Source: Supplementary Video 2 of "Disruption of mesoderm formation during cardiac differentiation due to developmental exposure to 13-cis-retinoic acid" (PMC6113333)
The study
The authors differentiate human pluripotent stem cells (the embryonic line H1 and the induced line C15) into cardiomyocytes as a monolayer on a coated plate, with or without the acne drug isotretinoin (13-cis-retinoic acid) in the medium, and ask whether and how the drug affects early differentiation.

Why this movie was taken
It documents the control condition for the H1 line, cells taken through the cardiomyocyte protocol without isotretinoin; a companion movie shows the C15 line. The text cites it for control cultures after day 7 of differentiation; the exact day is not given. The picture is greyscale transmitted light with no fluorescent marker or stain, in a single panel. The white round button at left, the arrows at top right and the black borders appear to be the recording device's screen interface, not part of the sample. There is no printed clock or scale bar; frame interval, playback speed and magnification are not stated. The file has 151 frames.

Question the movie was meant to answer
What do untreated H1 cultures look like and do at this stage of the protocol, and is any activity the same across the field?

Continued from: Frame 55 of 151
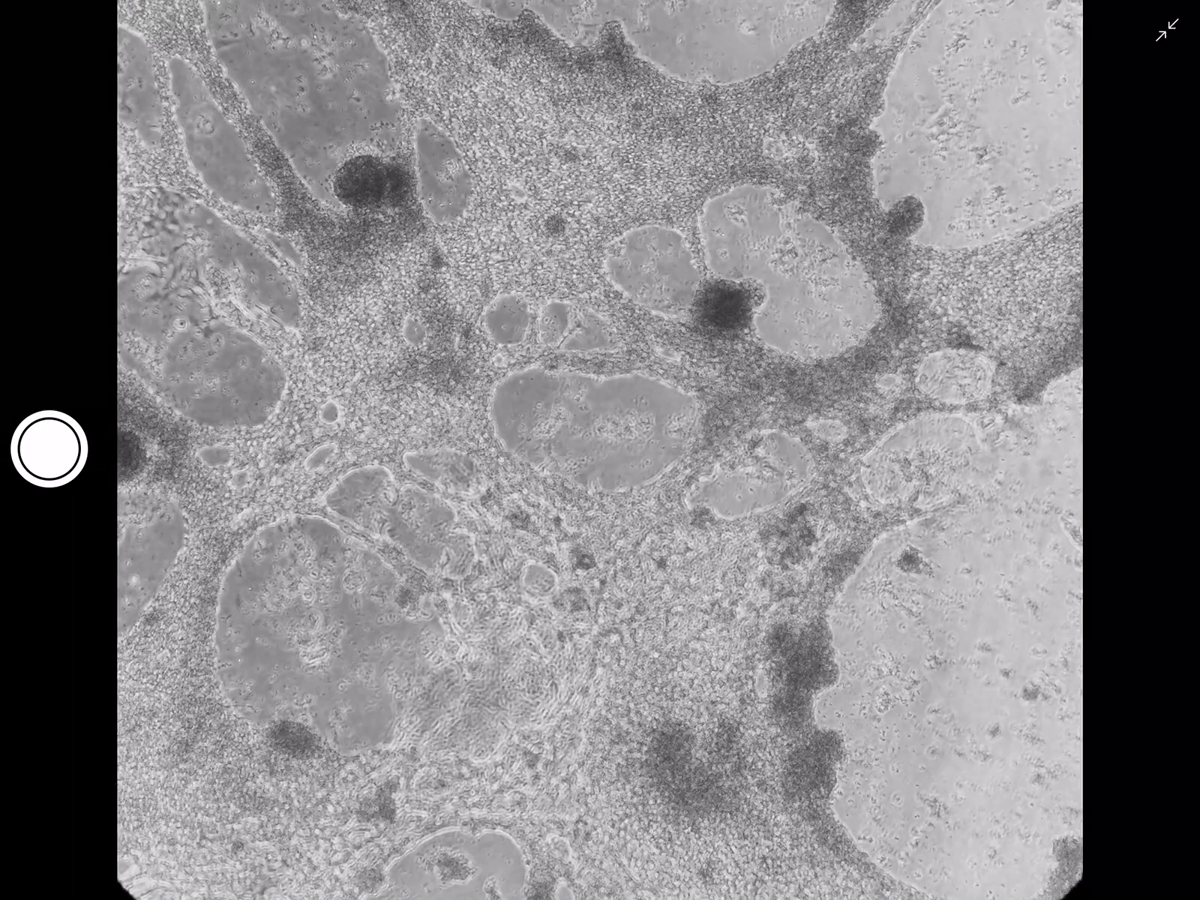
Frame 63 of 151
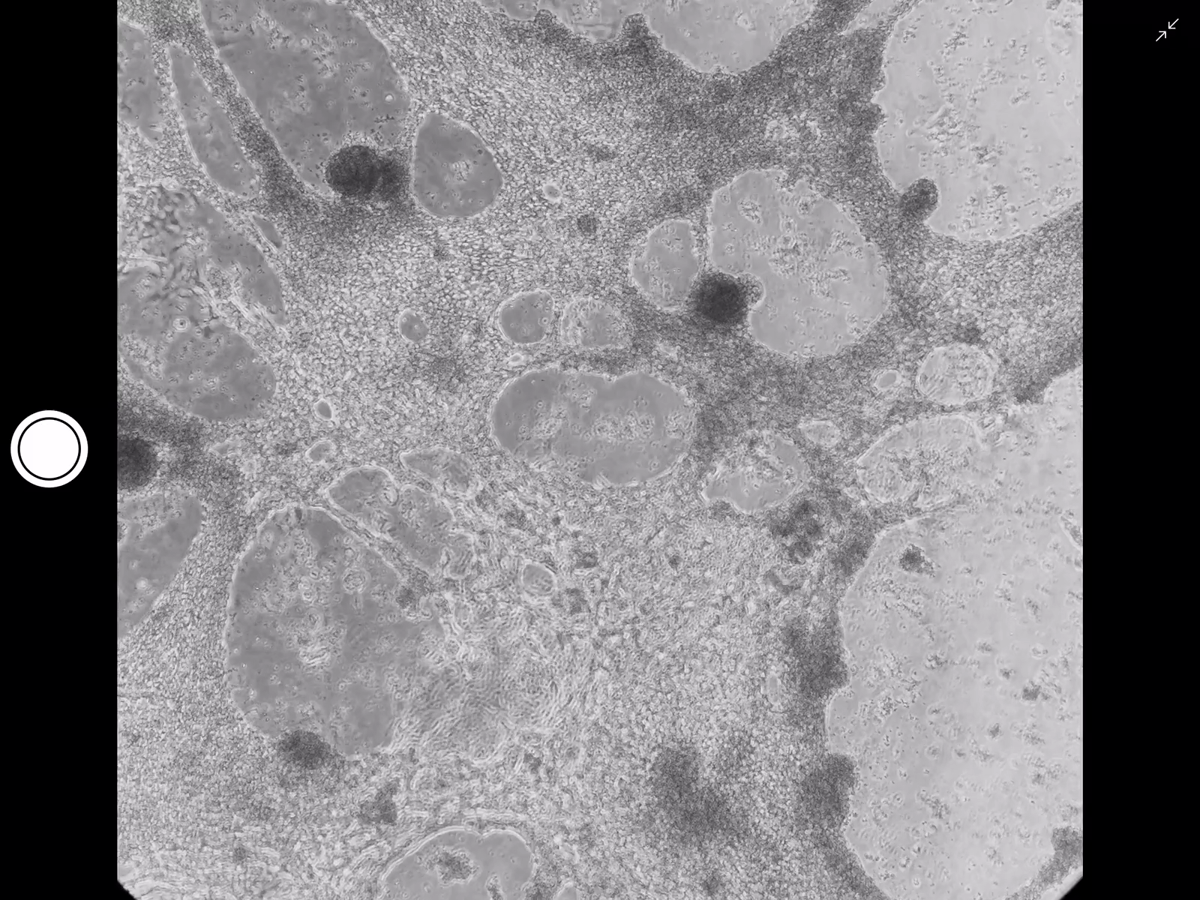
The upper right contracts for a third time, at much the same point in the cycle, so its phase relation to the middle is holding. Shortening has again reached it along the right rim of the gap beside the central knob. Most of the lobe-squeezing comes after frame 56: the bridge beneath the uppermost gap darkens as its cells bunch up, compressing the left lobe beside the central knob and stretching open the gap next to the upper-left knob. Meanwhile the middle relaxes, with that knob moving back outward, the patchy dark tissue thinning and its small gaps reopening. In the strip above the central gap, darkening again advances from right to left.

Three matching cycles make unrelated pacemakers less likely. Gap-junction coupling is probable, although mechanically entrained pacemakers could also hold this order.

On the left, the tissue strip outside the large gap again moves inward, and it darkens near the marginal knob by about frame 62. I earlier called this uneven release; the recurrence and the local thickening suggest a contraction with its own delay, though pull from outside the field is possible.

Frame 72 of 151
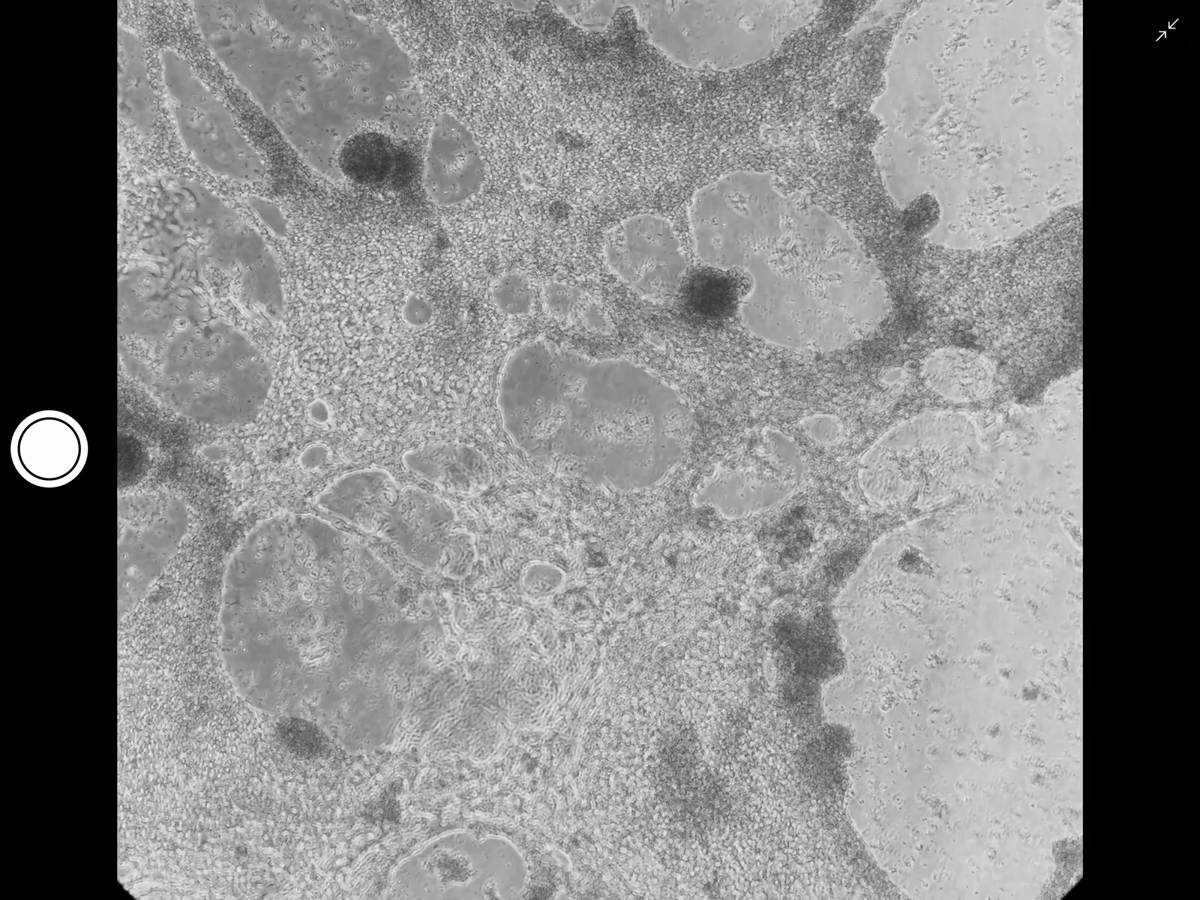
The third impulse has run its course through the upper right, and the next one is entering by the right-hand bridge, close to the expected time. The compressed lobe beside the central knob reopens first, mostly by frame 67. The bridge darkens at its outer end from about frame 63 and at its inner end from about frame 68, and draws its small knob down as cells bunch up; by frame 72 the right rim of the gap beside the central knob is darkening too.

The gap beside the upper-left knob narrows sharply over the later frames, again with the knob moving toward it. Tissue on its far side began to darken at about frame 64, almost with the outer bridge but after the upper right. These two regions therefore probably carry successive impulses about one beat apart, though passive pull could contribute on the left. The strip outside the large left gap moves back out, as expected if its own contraction is ending.

Along the lower-right gap, darkening travels downward: the upper edge first, the upper clump at about frame 63 and the lower clump at about frame 70. This is probably another limb of the earlier impulse spreading from the bridge, which makes these clumps an unlikely origin of the beat.

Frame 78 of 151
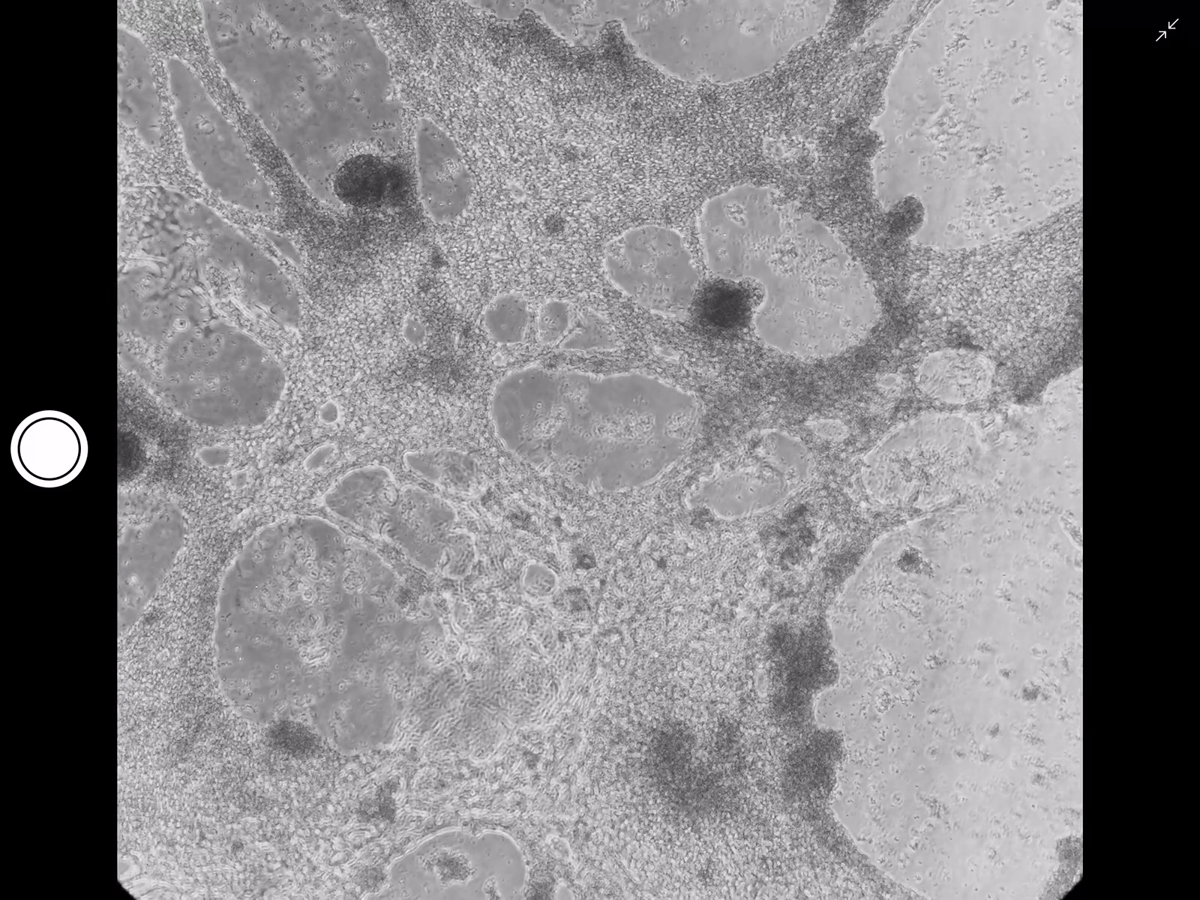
The middle of the sheet is contracting for a fourth time, again about 23 frames after the last, so the rhythm has neither drifted nor skipped. Tissue just left of the small gaps above the central gap darkens as its cells bunch up, clearly by frame 74, and the tissue beneath the upper-left knob follows closely. That knob descends, the left-hand gaps shift inward and the small gaps are pinched or skewed. Tissue right of the central gap darkens mainly after frame 75, while the gap flattens and lengthens sideways.

This timing looks like spread from left to right, but the strip between the two sides does not darken in that order. The right side instead follows the right-hand bridge: the right rim of the gap beside the central knob darkens at about frame 72 and its lower rim at about frame 76. The two sides are thus probably contracting on successive impulses, both arriving from the right.

The lower-right clumps continue inward, and the broad patch beside them darkens from about frame 74, after the edge above. The right-hand bridge lightens as its cells relax and its small knob is pulled on toward the neighbouring rim, preserving the handover without a field-wide pause.

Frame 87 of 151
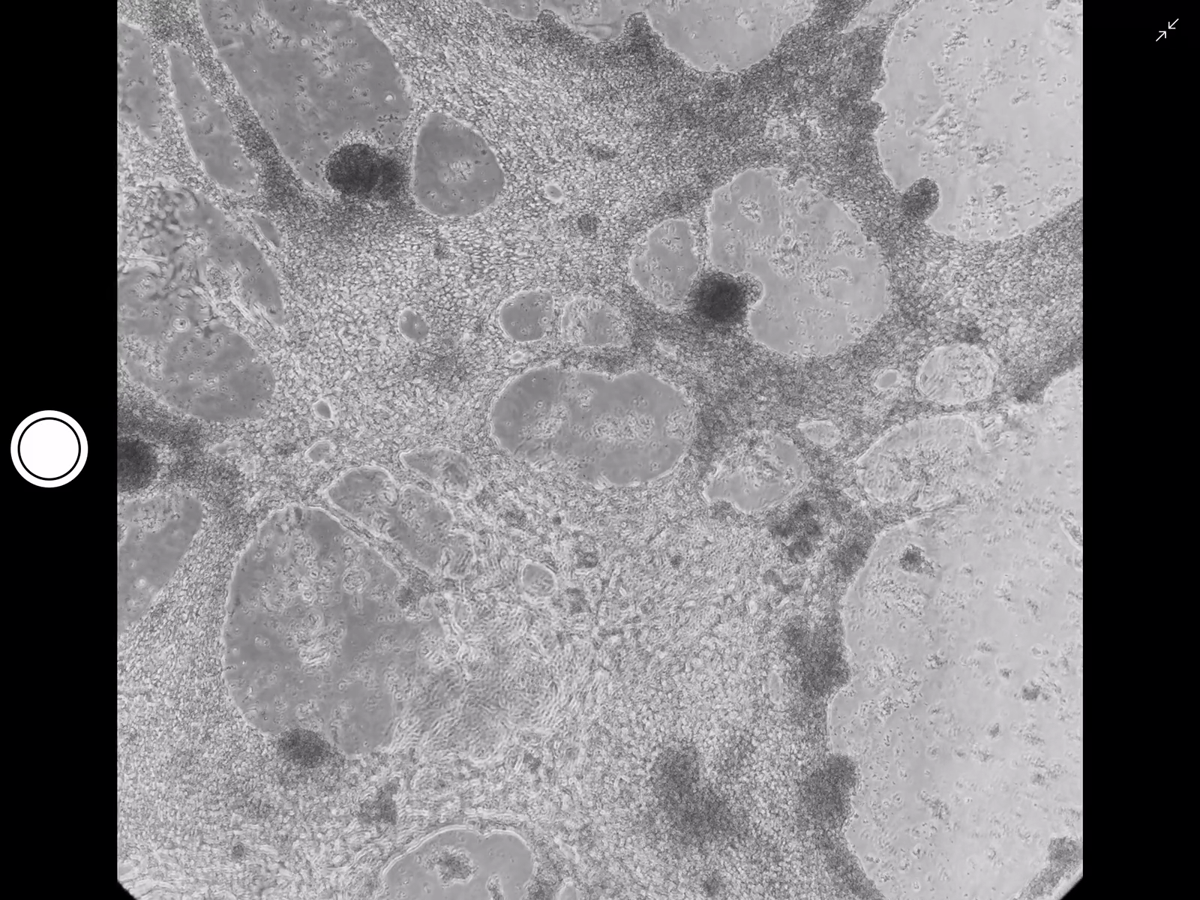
The upper right contracts for a fourth time, again about 23 frames after its last turn, so its delay behind the right-hand bridge still holds. Cells in the bridge beneath the uppermost gap bunch and darken from about frame 80, squeezing the left lobe beside the central knob. Their pull stretches open the gap next to the upper-left knob, while the lower-right clumps swing back outward.

Within the middle, the tissue below the upper-left knob thins as it relaxes, but the tissue right of the central gap remains darker because it began to shorten later. From there, darkening advances leftward along the strip above the central gap between about frames 81 and 87. The impulse therefore passes the gap beside the central knob on both sides, above through the upper right and below through this strip, heading left in each limb. That is the pattern of a wave splitting around an obstacle, not of one circling it.

At the left edge, the tissue around the marginal knob darkens and its rim moves inward at about frame 86. That favours local thickening during contraction over pull from outside the field alone. Four stable cycles strengthen the case for coupling.

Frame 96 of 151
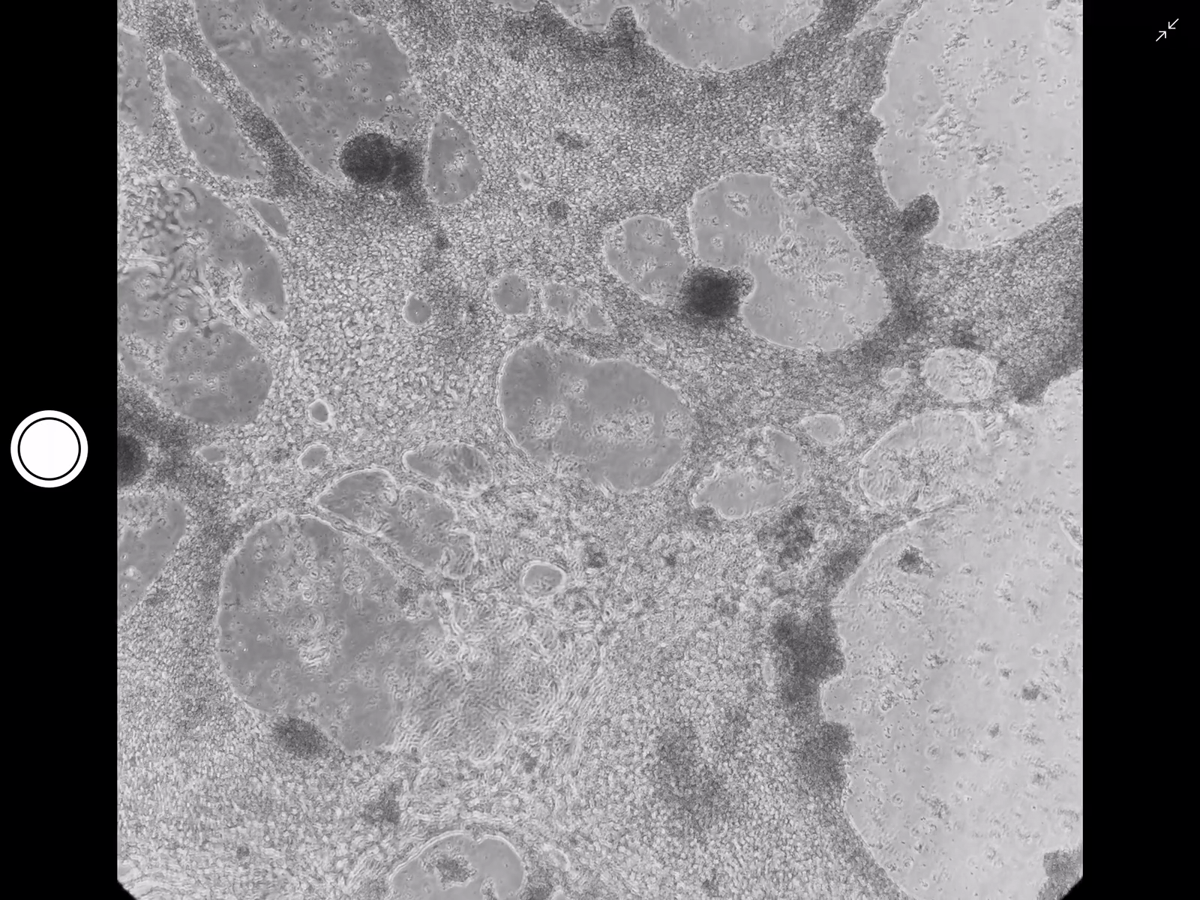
The fourth impulse leaves the upper right as the fifth comes in along the right-hand bridge, on schedule. The upper-right tissue lets go first: by frame 91 the squeezed lobe beside the central knob has begun to reopen. Tissue right of the central gap also lightens, confirming that it relaxes later than the rest of the middle. In the right-hand bridge, darkening moves inward from the outer end, at about frame 87, to the inner end, at about frame 91, and reaches the right rim of the gap beside the central knob by frame 96, as if activation travels along it.

The lower-right clumps darken from the top downward, the lower one from about frame 93, and draw inward alongside the bridge. The edge above them had darkened earlier, so they are probably being reached late by the previous impulse rather than starting the next beat.

The gap beside the upper-left knob narrows mostly after frame 91, while the left marginal knob moves outward as its region relaxes.

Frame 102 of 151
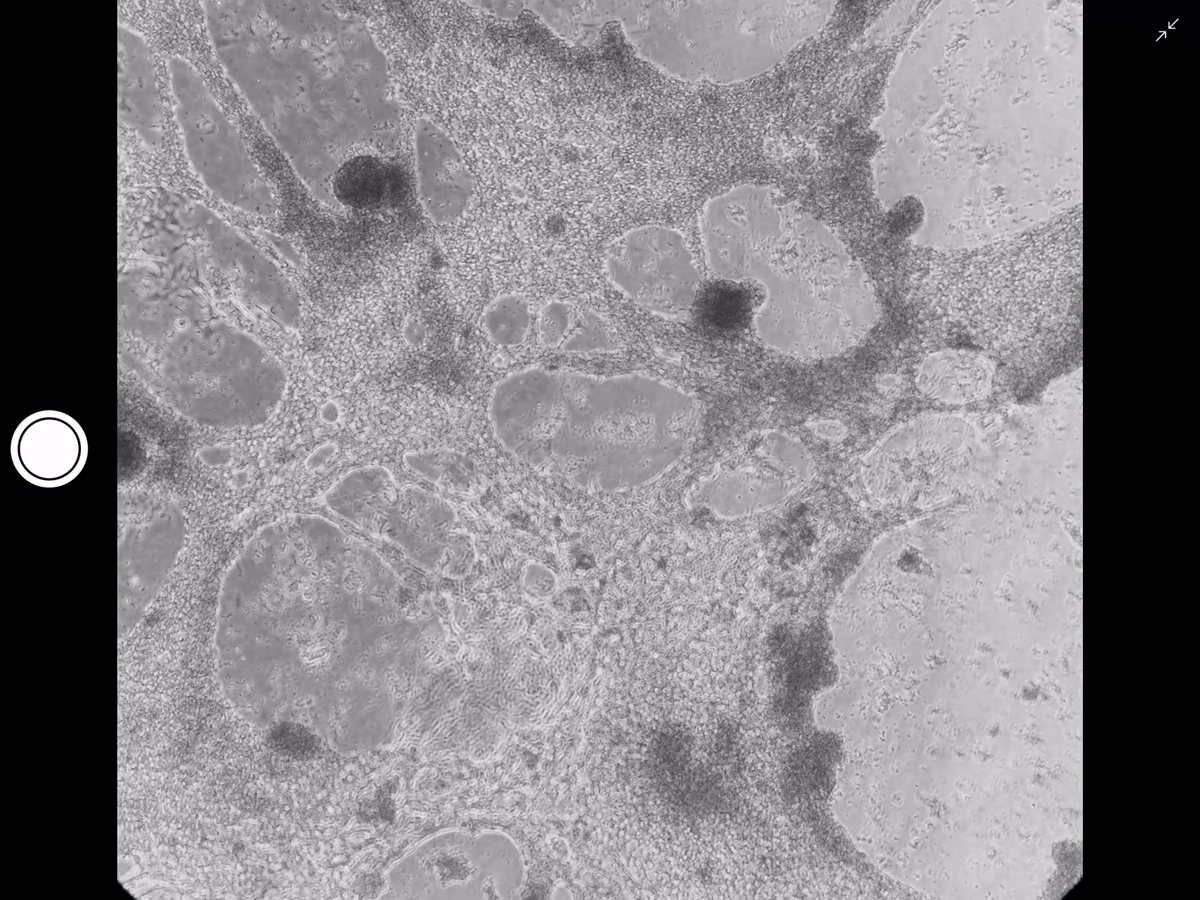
The middle of the sheet begins its fifth contraction on schedule, about 23 frames after the fourth. The upper-left knob descends, and cells beneath it and left of the small gaps bunch up by about frame 98. Tissue right of the central gap darkens mainly from frames 100 to 102. The right side follows directly from the right-hand bridge, since the darkening moves from the bridge's inner end onto the right and lower rims of the gap beside the central knob over these frames. The earlier-starting left side is better explained as the far end of the previous impulse.

The central gap flattens and widens, and the thin strip along its upper rim looks streaked parallel to that rim. The cells there are probably stretched along the strip as tissue at either end shortens, which also fits an impulse that has not yet entered it.

The lower-right clumps keep moving inward, and a broad patch of tissue beside them darkens from about frame 97. So the active region reaches below the central gap, although the aligned swirls still barely move. Meanwhile the right-hand bridge lightens, and its small knob is pulled on toward the neighbouring rim.

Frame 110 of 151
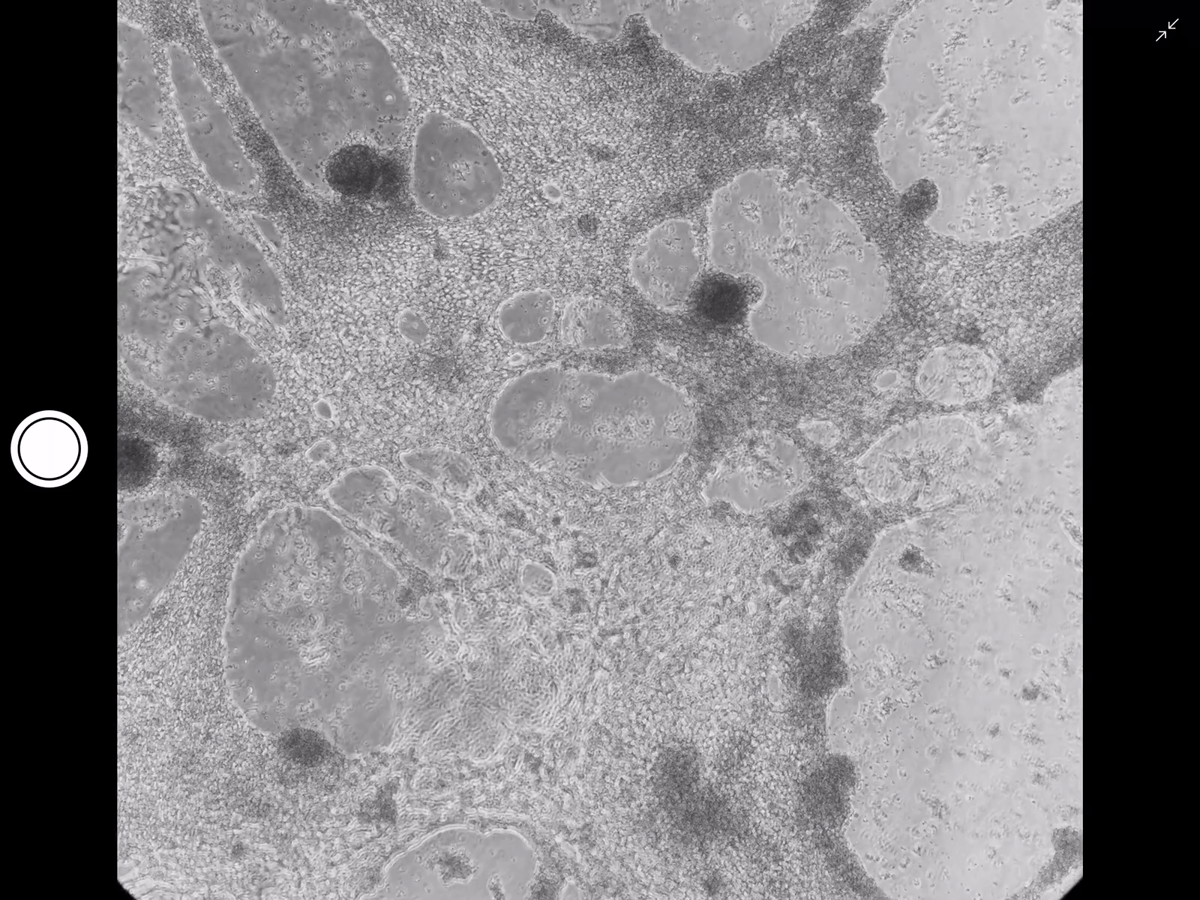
The upper right is taking its fifth turn on schedule, and it begins shortening before the middle has let go. By frame 105 the bridge beneath the uppermost gap is already bunching and squeezing the left lobe beside the central knob, while the upper-left knob recoils mainly after frame 107. Such overlap is expected if each contraction lasts longer than activation takes to cross to the next region, probably because immature cardiomyocytes clear calcium slowly.

The lower-right clumps, drawn in since about frame 93, swing outward mostly after frame 106, and the lower one also slides down along the gap edge. Tissue below the broad patch darkens from about frame 104, so the shortening is probably moving on downward and pulling the relaxing clumps after it. Their position alone is therefore a poor guide to when their own cells are active.

The small gaps above the central gap reopen, and tissue to its right stays dark while darkening spreads from it leftward along the strip between them. The left margin thickens and extends inward, as in the previous cycle. The stable order fits coupled tissue driven by a regular train of impulses, whether from a pacemaker or from re-entry outside the field.

